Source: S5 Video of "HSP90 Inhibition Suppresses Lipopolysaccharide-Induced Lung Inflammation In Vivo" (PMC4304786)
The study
The authors test what ganetespib, a non-geldanamycin inhibitor of the chaperone HSP90, does in a mouse model of lung inflammation induced by bacterial lipopolysaccharide. Alongside the animal work they film isolated neutrophils in culture.

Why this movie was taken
It is one condition of a live-imaging survival assay. Neutrophils purified from mouse bone marrow (routinely >98% pure) were labelled with Cell Tracker Green (green), pre-incubated with 16 nM ganetespib (in DMSO) for 15 min, then given GM-CSF (10 ng/mL) as a survival factor, with propidium iodide (red, marks dying cells) in the medium. Companion movies show DMSO vehicle, and SN-38 as a positive control that kills neutrophils. Single panel, wide-field, 10x objective, 37°C; fluorescence appears overlaid on a grey image of the cells. One frame per hour, 25 frames; printed clock 1 to 25 hrs. Scale bar 100 µm.

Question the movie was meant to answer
How do neutrophils cultured with GM-CSF fare over about a day in this concentration of ganetespib, judged by the green and red labels?

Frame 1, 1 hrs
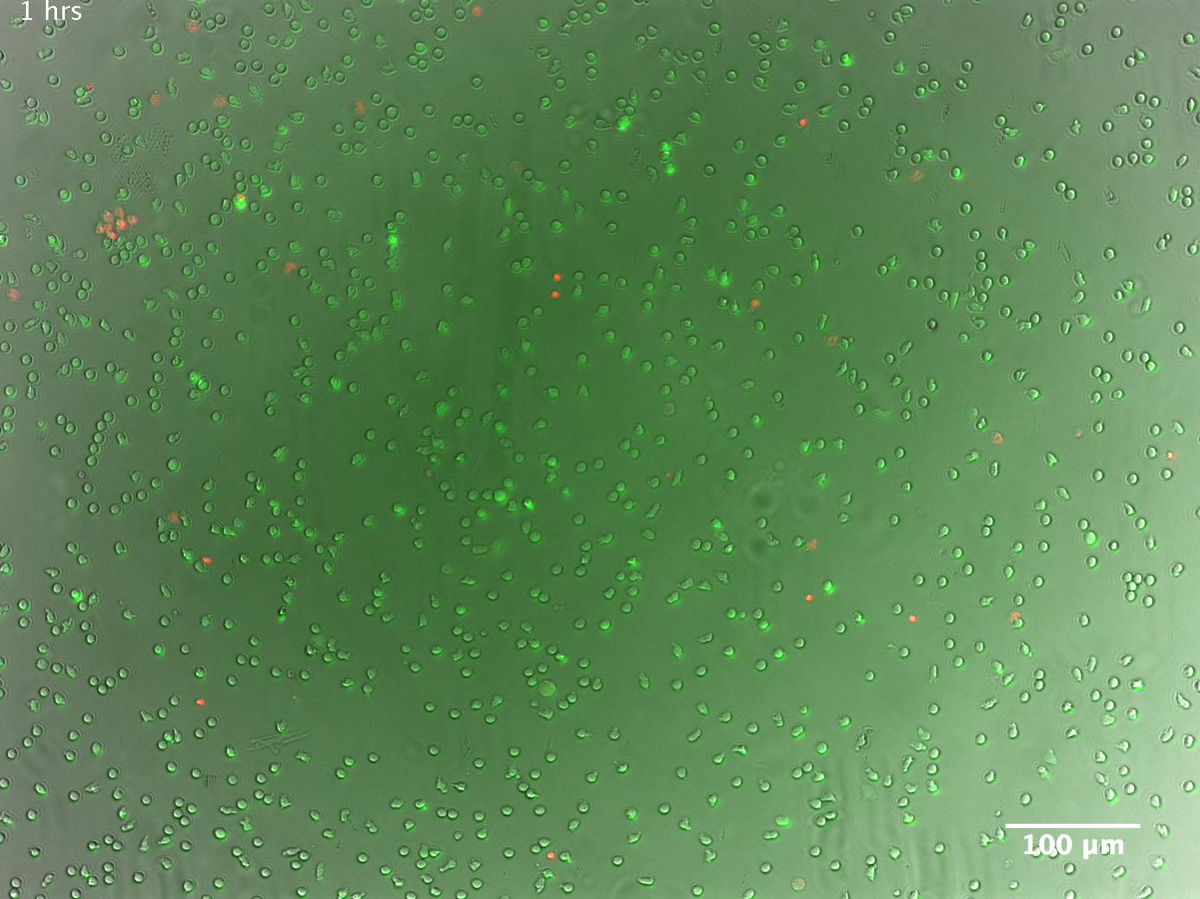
These neutrophils are short-lived, non-dividing cells whose default fate is apoptosis, and GM-CSF delays it. In other work, its receptor signals through JAK2-STAT5 and PI3K-Akt, sustaining short-lived survival proteins such as Mcl-1. JAK2 and Akt are among the kinases that HSP90 can stabilise, so ganetespib, which blocks the chaperone's ATP pocket, could weaken that support; the experiment asks whether 16 nM does so within a day. Intact cells retain Cell Tracker Green, whereas propidium iodide reaches nucleic acid only after the plasma membrane fails, so it reports late death and misses early apoptosis.

At 1 h the population is overwhelmingly membrane-intact: hundreds of separate cells exclude propidium iodide, and only a few dozen at most take it up. Many intact cells are smooth and round, while others are elongated or carry ruffled, tapering ends, the shapes of neutrophils polarising and probably crawling, as GM-CSF priming and contact with the dish can induce. About eight propidium iodide-positive cells form one clump beside healthy-looking neighbours; these probably died during isolation, since drug exposure has been brief. Cell Tracker varies between cells, probably through uneven loading, and the broad background haze makes its brightness a poor measure of viability here.

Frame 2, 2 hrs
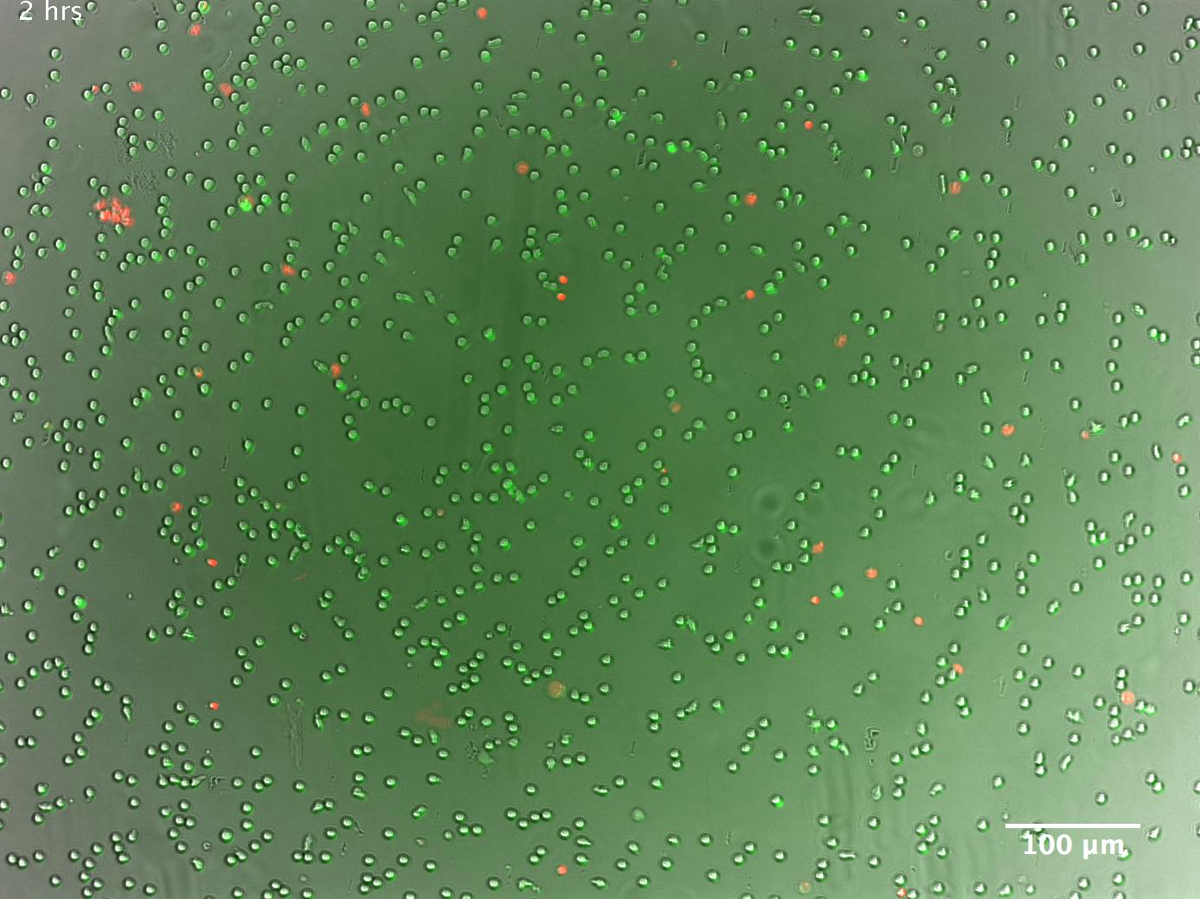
Most neutrophils have relaxed from a polarised to a rounded state while keeping their membranes intact. The tapering, ruffled shapes common at 1 h are now a minority, and the round cells still exclude propidium iodide, so this is a change in cortex and adhesion rather than late death. Probably the activation caused by isolation, plating and fresh GM-CSF is fading, and the actin-rich fronts are retracting. Neutrophils in the DMSO vehicle movie are also mostly round at 2 h, so HSP90 inhibition is not needed to explain the state, although fewer of them started out polarised and the focus differs, so a small early drug effect is not excluded.

Intact cells have changed position relative to the fixed debris beside the dead clump, and some now sit in short rows. They have therefore moved over the dish, by crawling or passive drift, which hourly frames cannot distinguish.

Dead cells remain a few dozen among hundreds. The original clump persists with stronger propidium iodide signal, perhaps from further dye binding, though a focus shift may contribute. No wave of death has begun.

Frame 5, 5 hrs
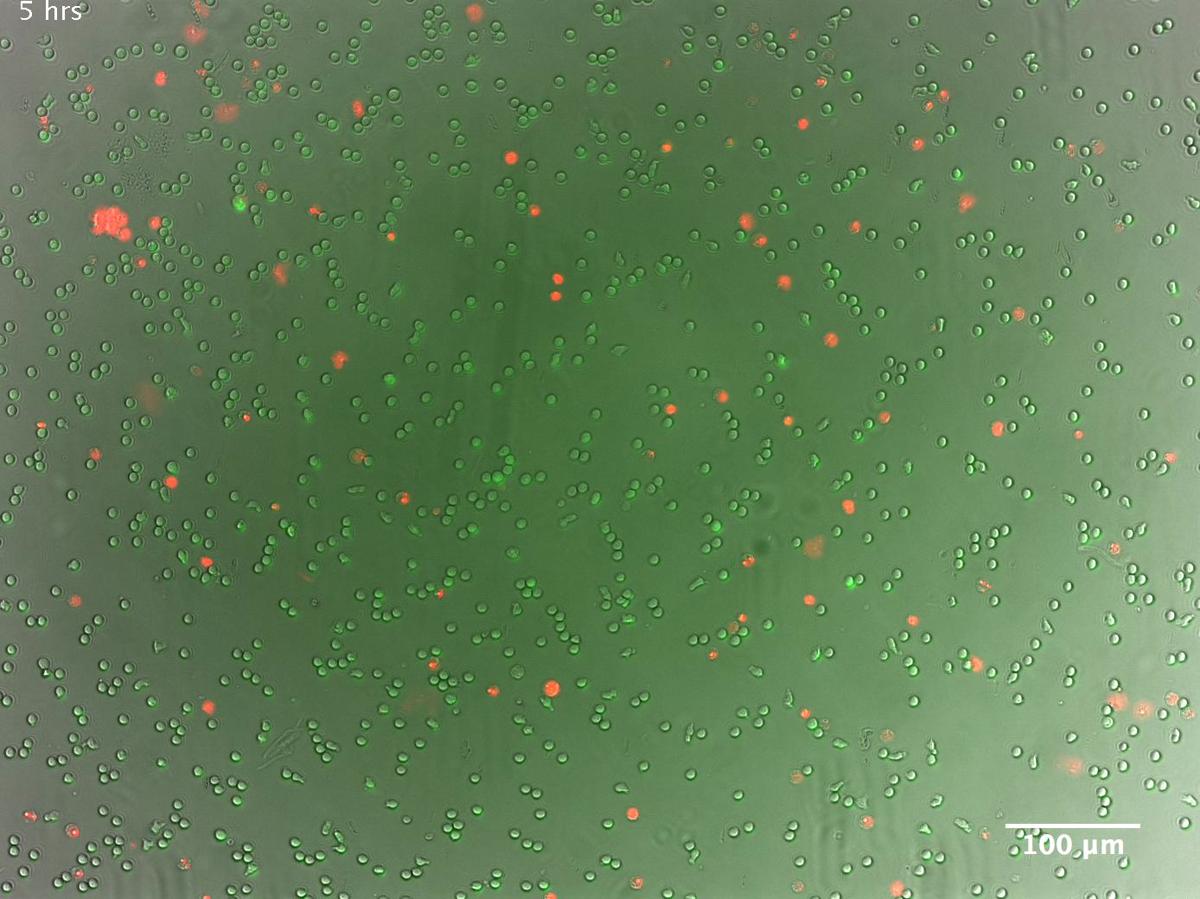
A slow trickle of neutrophils is now losing membrane integrity, while the great majority still survive. Propidium iodide-positive cells and fragments have roughly doubled since 2 h, from about 50 to about 110, accumulating gradually at scattered sites, yet hundreds of rounded cells still exclude the dye. This suggests cells reaching the end of their individual lifespans rather than synchronous killing. Near the old clump, one dying cell was faintly stained at 4 h and strongly by 5 h, so permeabilisation or dye binding takes about an hour there. It is small and compact, consistent with apoptosis ending in secondary necrosis, though shape alone cannot prove it. A small beaded corpse below the clump does the opposite, losing most of its stain over the same hour, so some dead cells are already dropping out of the count.

The clump's signal has kept rising, favouring continued dye binding to exposed DNA over focus alone. Diffuse stained patches could be spilled chromatin or floating dead cells.

A minority of intact cells remain elongated, and neighbours have rearranged, so some probably still crawl. Cell Tracker has weakened, as it also does in vehicle, so label loss or bleaching is likelier than a drug effect. The DMSO vehicle field holds a similar number of stained bodies at 5 h, once its dimmer staining is allowed for, so ganetespib adds little visible death so far.

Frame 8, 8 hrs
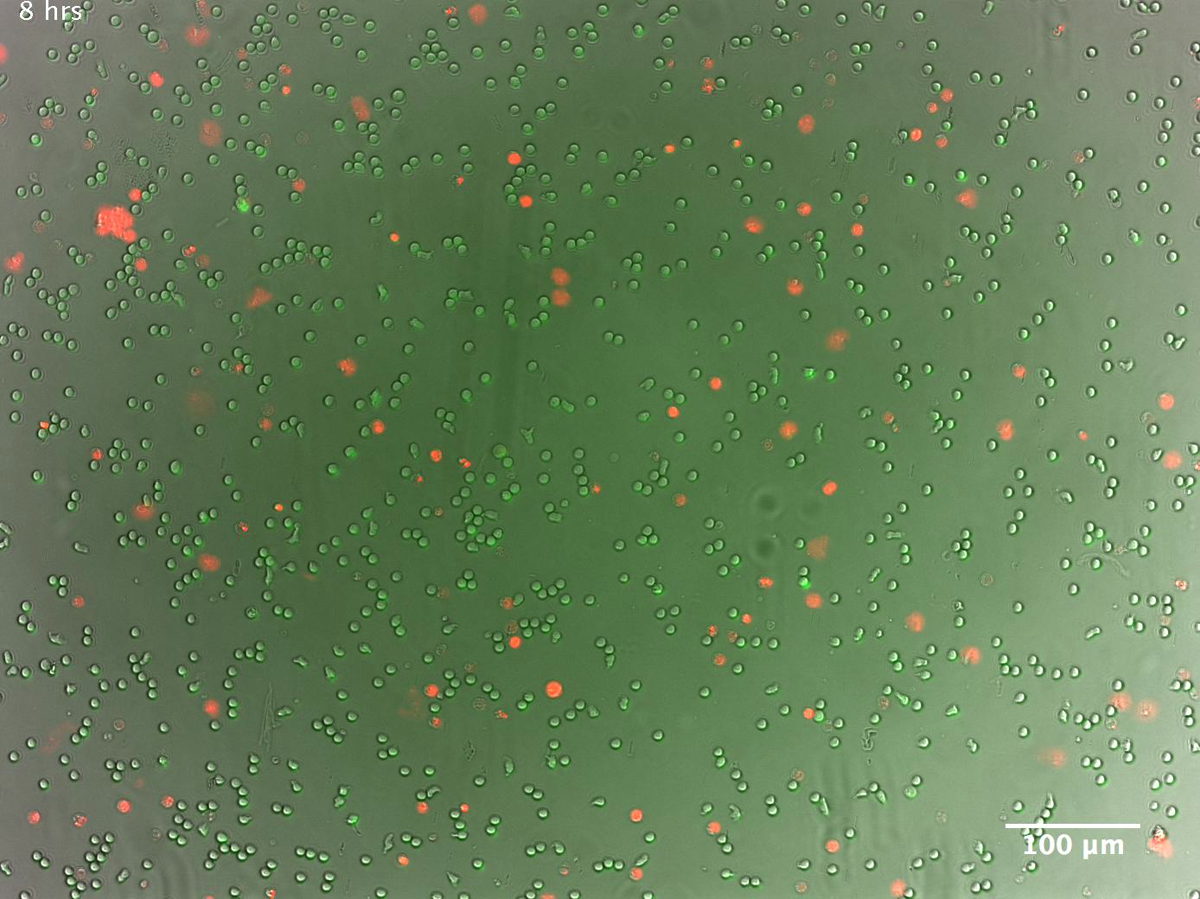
Neutrophils keep dying one at a time, while hundreds still exclude propidium iodide. Positive cells and fragments rise only modestly from 5 to 8 h, from about 110 to 150, at scattered sites, so survival signalling has not collapsed across the population.

The dead cells are now changing too. The compact corpse well below the old clump has become broader, and each member of a stained pair in mid-field has spread from about 7 to 12 µm since 5 h. The pair's summed propidium iodide signal does not fall as it spreads, so their condensed chromatin is probably swelling and unpacking after membrane rupture rather than being lost, which would explain at least some diffuse patches. NET-like chromatin release could look similar, and drifting out of focus may add to the effect. Beside the old clump, a cell first stained at 7 h holds several bright beads at 8 h, consistent with a nucleus fragmented by apoptosis before its membrane failed; a lobed nucleus could look similar.

Intact cells regroup into short chains, and a minority stay elongated, so shape control persists. One corpse also moved around the clump, showing that displacement can be passive, perhaps through pushing by neighbours or fluid flow.

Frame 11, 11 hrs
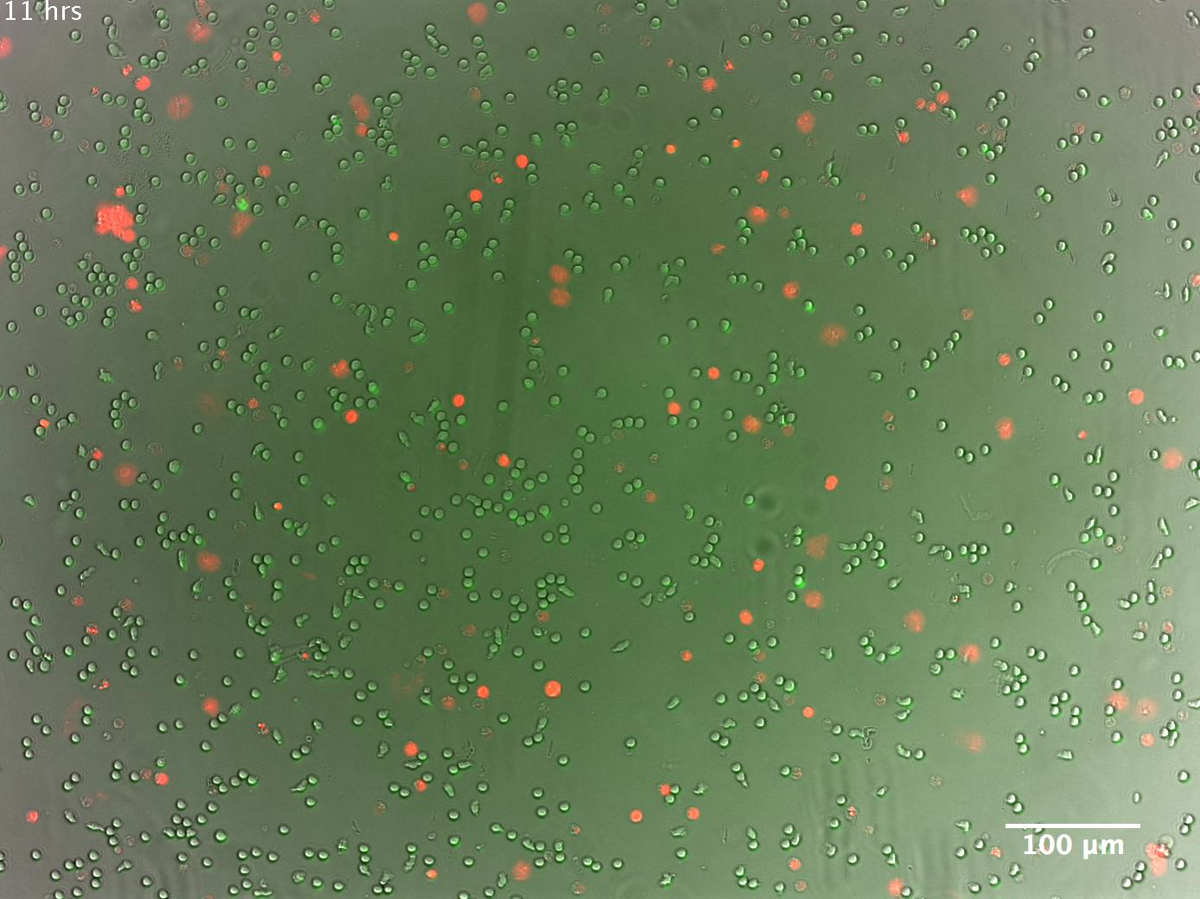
The neutrophil population is still holding: cells keep dying singly, and hundreds exclude propidium iodide. Right of the clump and below it, one round cell gains propidium iodide from barely detectable at 8 h to strong by 11 h, so its membrane probably leaks progressively. Below the clump, a beaded corpse appears between 10 and 11 h, again consistent with a nucleus fragmented before rupture.

Dead cells can also lose their signal. The beaded corpse beside the clump fades over three hours to a faint, diffuse body, probably as nucleases degrade its DNA or chromatin disperses. Strongly stained cells stay near 110 from 8 to 11 h while paler stained bodies become more numerous, so gain and fading now roughly balance and the bright cells undercount cumulative death.

A minority of intact cells is elongated or irregular, much as at 8 h, so survivors can still shape their actin cortex. This argues against general drug-induced collapse.

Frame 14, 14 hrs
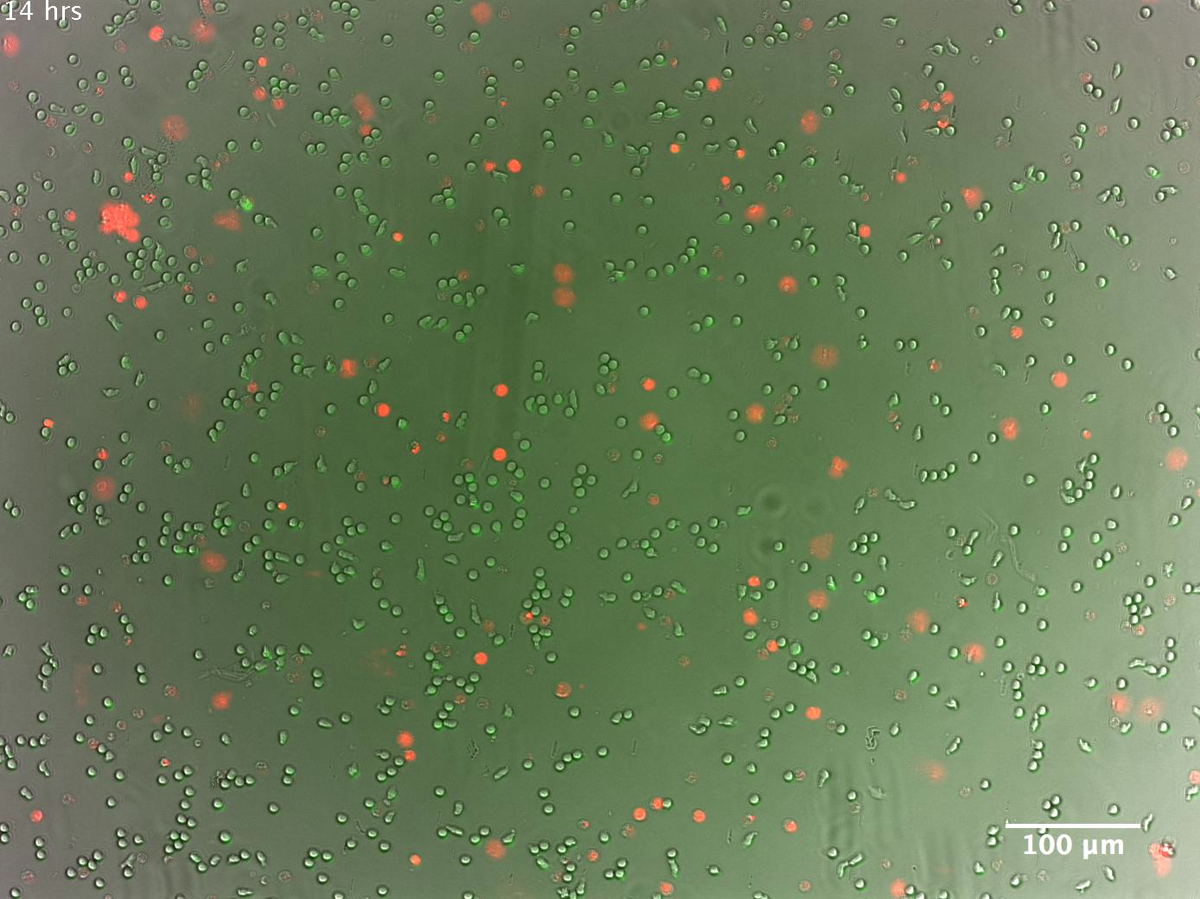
Some living neutrophils are polarising again, while death continues at a slow, scattered pace. Beside the old clump, where nearly all cells were round at 11 h, many are elongated or tapered by 14 h. Across the whole field the proportion of round cells has hardly changed, so this is local so far. Their actin cortex can still polarise, probably supporting crawling, though GM-CSF need not be the only stimulus. Signals from dying neighbours could contribute.

New corpses still appear: by 14 h a beaded one lies at the clump's upper right, absent an hour earlier, consistent with another apoptotic nucleus losing its membrane barrier.

Corpses can also fade within an hour. The large, bright corpse low in mid-field is intact at 12 h, but by 13 h a much fainter body occupies exactly its place, with small stained bits beside it. This suggests abrupt rupture and partial chromatin loss rather than floating away. Strongly stained cells show no net rise, while pale remnants increase, so snapshots still underestimate total death. Hundreds of neutrophils exclude propidium iodide, with no mass killing at 16 nM.

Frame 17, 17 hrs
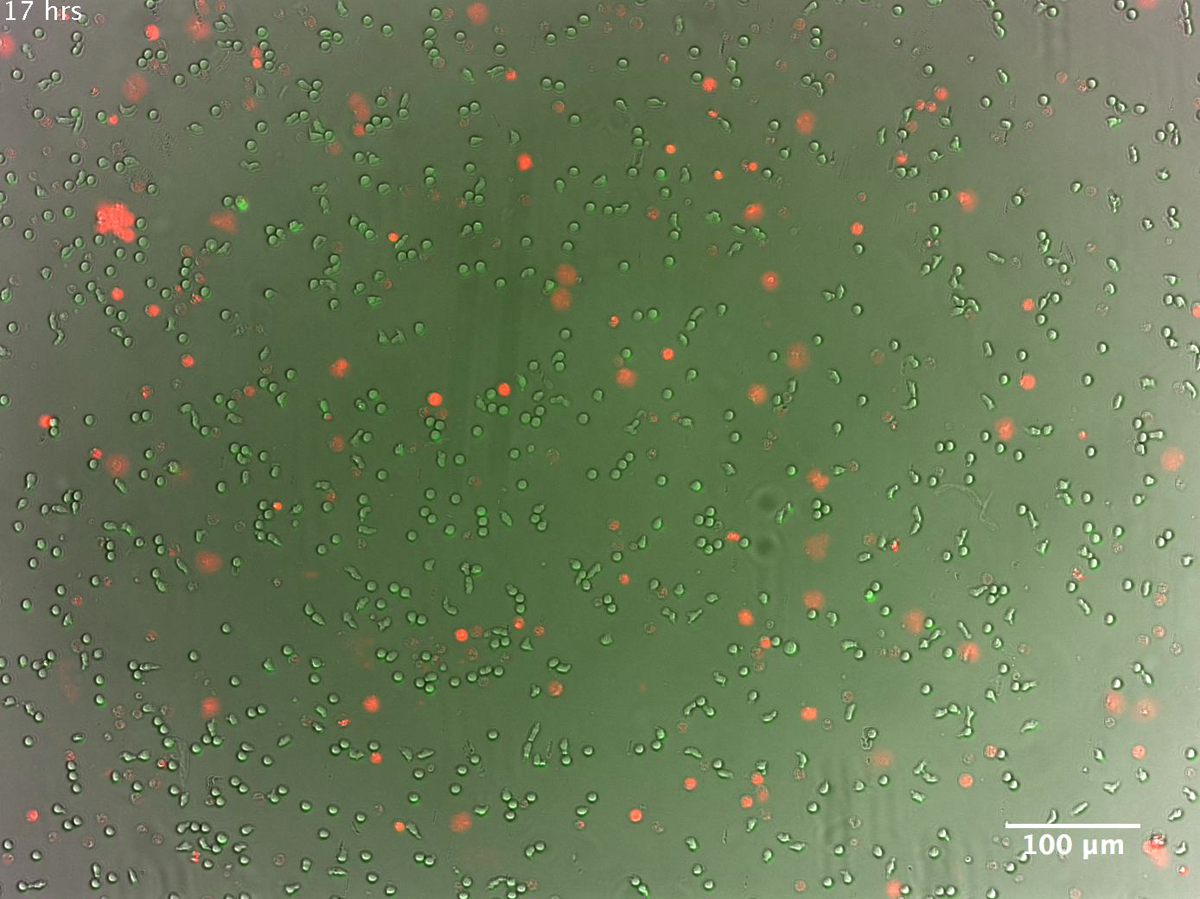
Neutrophils are still dying one by one, and their corpses break down about as fast as new ones appear, so strongly stained cells show no clear net rise. Below and to the right of the clump, a beaded cell turns propidium iodide-positive by 16 h and another by 17 h, fitting more apoptotic nuclei exposed by membrane failure. The beaded corpse at the clump's upper right loses most of its signal between 14 and 15 h. A bright round corpse in the left-central group, strong at 15 h, has a faint, broader body near its place at 16 h. That favours rupture and chromatin dispersal over floating away. Such pale ghosts appear to be accumulating, so total death is probably still creeping up.

Hundreds of survivors exclude the dye, and many remain elongated. The group below the clump has spread out without gathering on the corpses, giving no sign of directed attraction. Two corpses there also separated, so some displacement remains passive.

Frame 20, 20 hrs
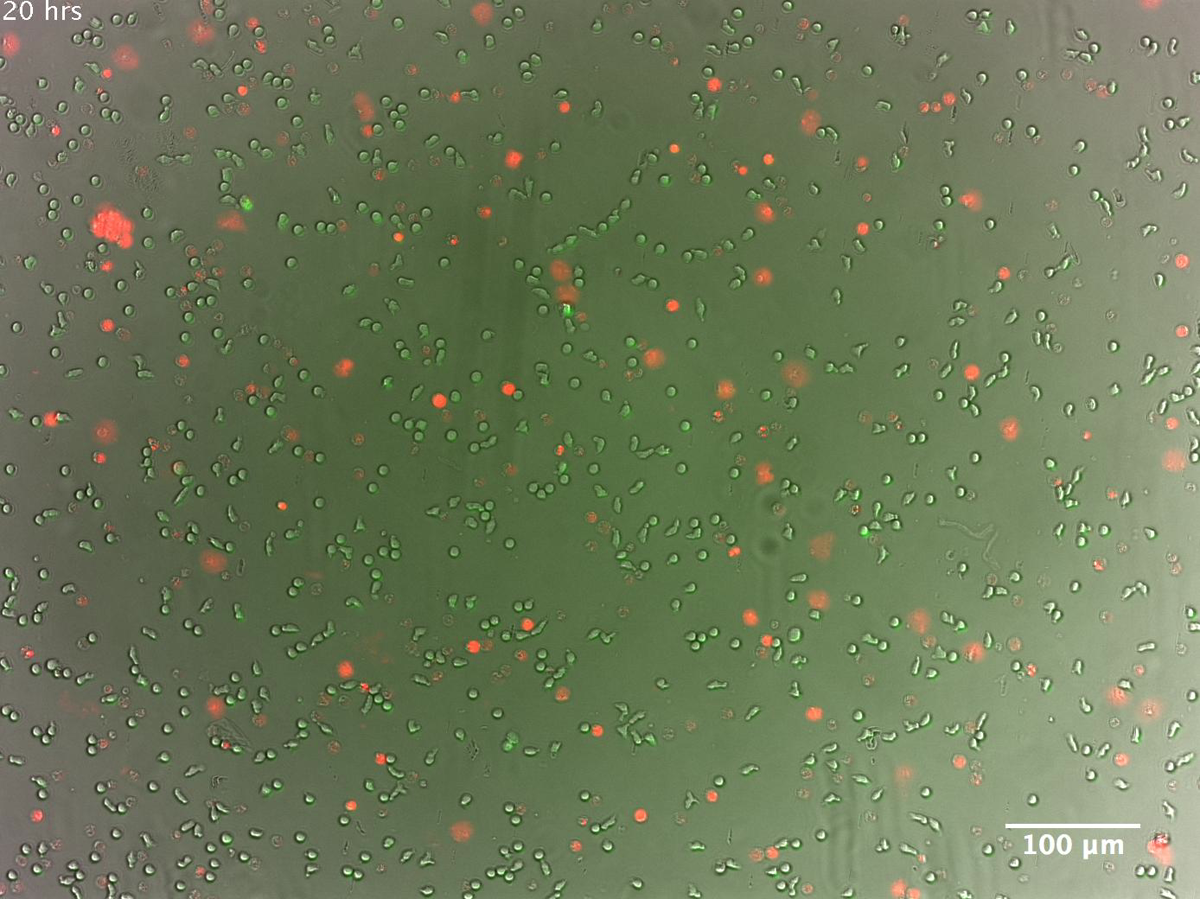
The surviving neutrophils are still reshaping and rearranging, while isolated deaths continue to leave pale remnants. More intact cells are elongated or irregular by 20 h. Above and to the right of the clump, one or two cells form a pair of bodies joined by a thin bridge, fitting a stretched crawling cell or two in contact. Well below the clump, a row of cells ending beside fading corpses at 18 h has dispersed by 19 h, so any gathering was brief; crawling and drift both remain possible.

Corpses differ in how long they hold stain. A beaded corpse right of the clump is bright at 18 h, but only a faint body lies near its place at 19 h, whereas two compact round corpses in the left-central group stay bright throughout. Perhaps apoptotic nucleases had already cut the beaded cell's DNA, so it dispersed soon after rupture, while the round corpses kept their chromatin packed. Pale ghosts keep accumulating among hundreds of dye-excluding survivors, so losses are gradual, with no late collapse.

